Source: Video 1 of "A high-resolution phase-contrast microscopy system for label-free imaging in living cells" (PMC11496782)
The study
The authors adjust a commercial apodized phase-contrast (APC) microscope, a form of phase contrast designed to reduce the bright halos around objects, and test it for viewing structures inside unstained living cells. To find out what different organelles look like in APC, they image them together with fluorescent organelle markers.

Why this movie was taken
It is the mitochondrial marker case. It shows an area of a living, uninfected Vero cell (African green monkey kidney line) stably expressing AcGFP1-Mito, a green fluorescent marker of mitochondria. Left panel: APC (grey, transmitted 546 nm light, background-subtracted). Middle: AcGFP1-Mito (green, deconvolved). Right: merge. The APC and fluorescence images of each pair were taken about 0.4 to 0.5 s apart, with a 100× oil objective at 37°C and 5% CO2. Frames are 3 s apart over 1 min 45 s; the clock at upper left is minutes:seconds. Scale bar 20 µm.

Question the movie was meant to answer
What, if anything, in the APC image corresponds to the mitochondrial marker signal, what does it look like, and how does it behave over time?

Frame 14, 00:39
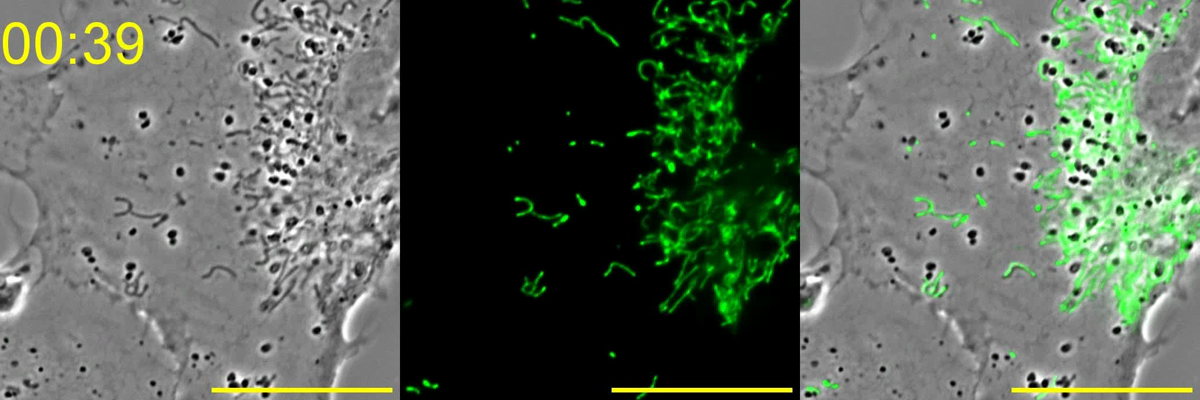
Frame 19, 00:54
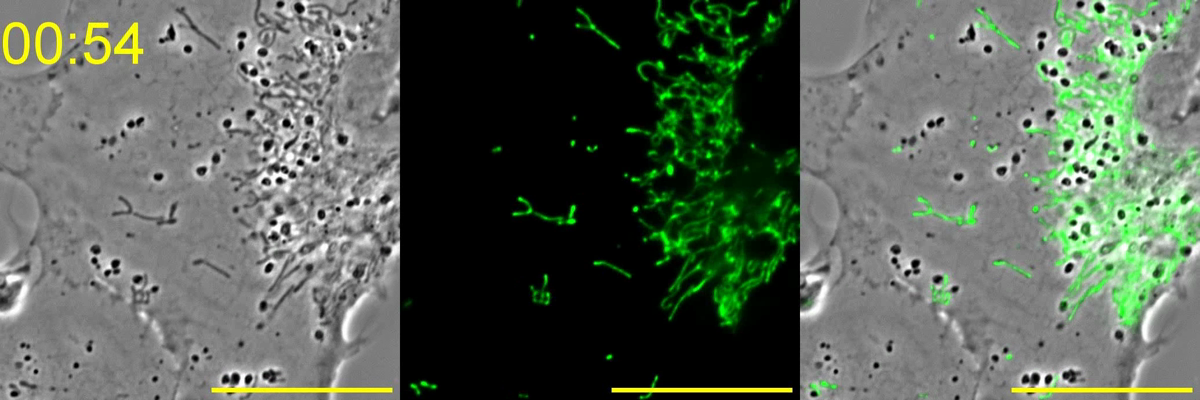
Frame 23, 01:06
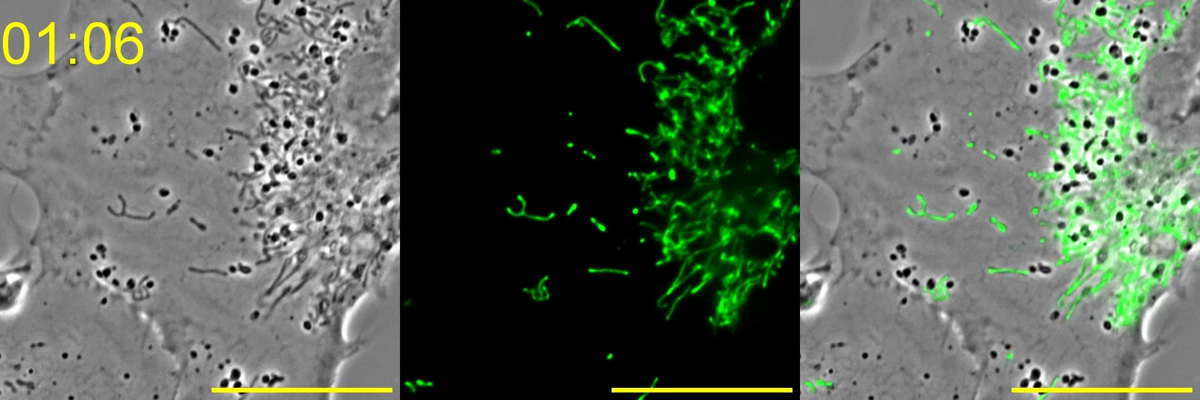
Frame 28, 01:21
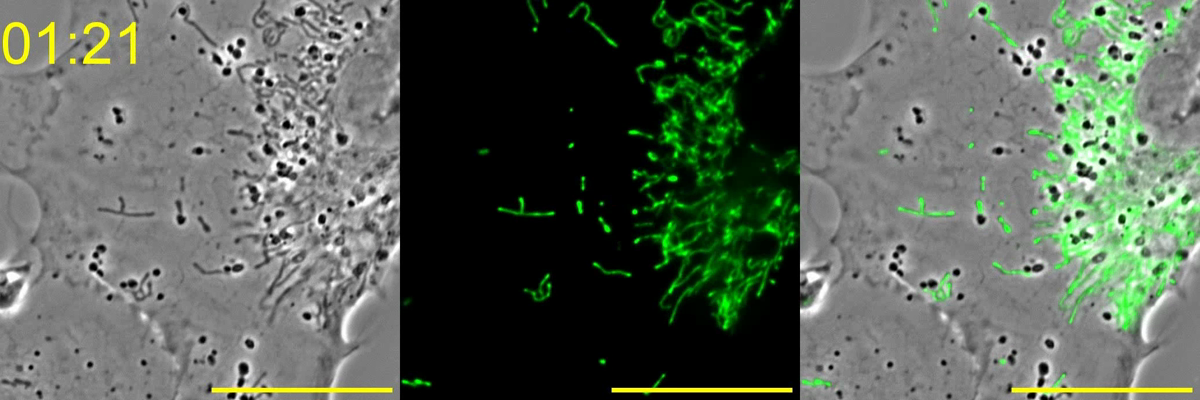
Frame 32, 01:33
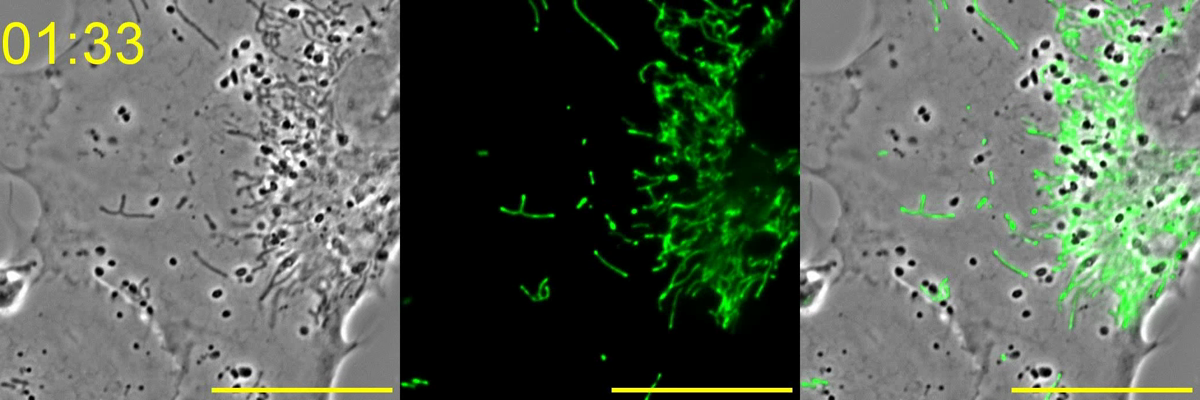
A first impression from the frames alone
A tip-to-side mitochondrial contact holds for about a minute under visible bending, then opens while a granule is at the junction. Seen: the bend of one folded mitochondrion meets the end of another by 00:36-00:39. The join survives Y, chain, and T shapes, and is open at 01:45, leaving a V and a free long arm. A marker-poor granule reaches the junction between 01:42 and 01:45. Notes measured pieces that match the original partners in length and marker share. Inference: a load-bearing tether released without matrix sharing fits best; transient fusion followed by fission at the same place is possible. Known: in other cells lysosome contacts can mark sites of mitochondrial fission and of untethering between mitochondria. The granule's identity and any causal role are unproven, since this is one event at 3 s sampling.

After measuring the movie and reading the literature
Joined mitochondria part as a granule arrives
In one living monkey-kidney cell, one pair of mitochondria stayed joined end-to-side for about 66 seconds and then came apart in the same 3-second interval in which a fast dark granule reached the join; whether the two had fused, and whether the granule caused the parting, is untested.

What cannot be decided comes first. This is one join in one cell. The movie has no outer-membrane, fission-protein or lysosome label, no photoactivation, and no frame within the 3 s of parting, so neither the nature of the join nor a role for the granule can be tested. The one available test of marker sharing gave a mixed answer.

Seen: two separate mitochondria meet at 00:36. By 00:39 the end of one (B) rests on the side of the folded other (A). They move together as a Y and then a T until 01:42, and are a V and a free rod at 01:45. Both channels show this, without repeated frames or bleaching. The contact is not fixed: it is at A's end in the first frame, 15 px along A in the next, and 20-24 px in later frames, with the marker signal of that arm rising. Release and re-contact between frames 13 and 14 cannot be excluded.

Marker sharing: A is 1.27-1.31 times as bright as B before, about 1.05 times while joined, and 1.40 times in the single frame after. The near-equality during the join is what sharing would give. The return to inequality within 3 s is not what passive mixing would give, and A had dimmed in frame 12, before contact. B's total is the same before and after. I therefore favour an association without complete mixing, at about 50%. Transient fusion stays open, the more so because a gap at the neck in frames 16-20 closes from about frame 23. A's projected length is about a quarter shorter after parting, so the first reader's length match holds for B only.

Granule: dark, marker-free, more like the paper's lysosomes than its droplets, unidentified. Its last step is 3.2 µm, its straight line crosses the join, and it ends between the pieces. Against a causal role: 1 of 2 measured partings in this movie had no granule within 3 µm; a Y in movie 2 persisted after about 33 s with a LysoTracker-positive body; the granule was already roaming this area. The other movies gave no repeat but were only partly searched.

The source paper uses the movie to show what mitochondria look like. Reversible joining on this time scale is published, as are contiguity without matrix exchange, tip-to-side geometry, encounter-triggered division and lysosomes at division sites. What remains is one clear example with an untested mechanical twist.

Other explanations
1) Transient (kiss-and-run) fusion with limited exchange, then fission at about the same place: 25%. For: neck closes late; A/B ratio near 1 during the join. Against: ratio 1.40 after.
2) Full fusion with complete mixing, then fission: 10%. For: same ratio. Against: ratio after parting, B's unchanged total, though this rests on one frame.
3) Abutment or overlap with no molecular join: 10%. For: 2D view, contact point moves. Against: 23 frames of co-movement through Y and T shapes. Other: 5%.
Separate question, the granule's role: coincidence or shared track 55%; physical displacement of the join 25%; lysosome-regulated untethering or fission 15%; other 5%. For coincidence: the same granule was already visiting nearby mitochondria (frames 27-34); mitochondrial skeleton within 0.67 µm of a dark granule is 2.1% overall but 20%, 18% and 27% in frames 33, 34 and 36; the other measured parting had none nearby; the movie 2 Y outlasted a lysosome-marked body. For displacement: the step crosses the join and ends between the pieces. Against regulation: no stay at the join before opening.
4) Granule only hides an intact join: under 5%; the green channel also shows two separate pieces.

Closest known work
NEAREST OPENED: PMC3359327, HeLa/MEF whole-cell tracking; fusion followed by fission is frequent, with an example fused at 15 s and split at 60 s. Same: reversible joining on this time scale. Left as new: the shifting end-to-side contact and a dark granule at the parting, 1 case.
PMC3981180 (opened): contiguous mitochondria couple electrically without matrix protein exchange. No separation or granule in the passages read.
PMC3486901 (opened): tip-to-side fusion/fission as a dominant reaction; still-image based model.
PMC5679753 (opened): mitochondria struck by motile intracellular bodies are pushed aside, or, where visibly constricted, divide in 60% (n = 23) within 1-5 min. Differs: intact tubule, delayed Drp1-dependent division.
PMC8429648 (opened): lysosomes at 43 of 73 division events; division, not release of a contact.
PMC7985376 (opened): mitochondria-lysosome untethering; its reference list gives Wong, Peng and Krainc 2019 on lysosomal regulation of inter-mitochondrial contact fate, possibly the closest paper by title, not found and not read. PMC9626967 (opened) summarises Liu 2009 kiss-and-run; PMC2771091 could not be opened.

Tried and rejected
Repeated frames and bleaching: not found. Granule masking: rejected by the green channel. Marker transfer from A to B: arm sums fell for A and rose for B during the join, but B was back at its starting total after it, so boundary assignment is a possible cause; not claimed and not excluded. 'Pieces match the original lengths': holds for B, not for A. 'Ratio unchanged, hence no sharing': withdrawn, since the ratio was near 1 during the join. Elastic recoil of A: tilt or defocus is equally possible. A check was truncated and a check repeated it.

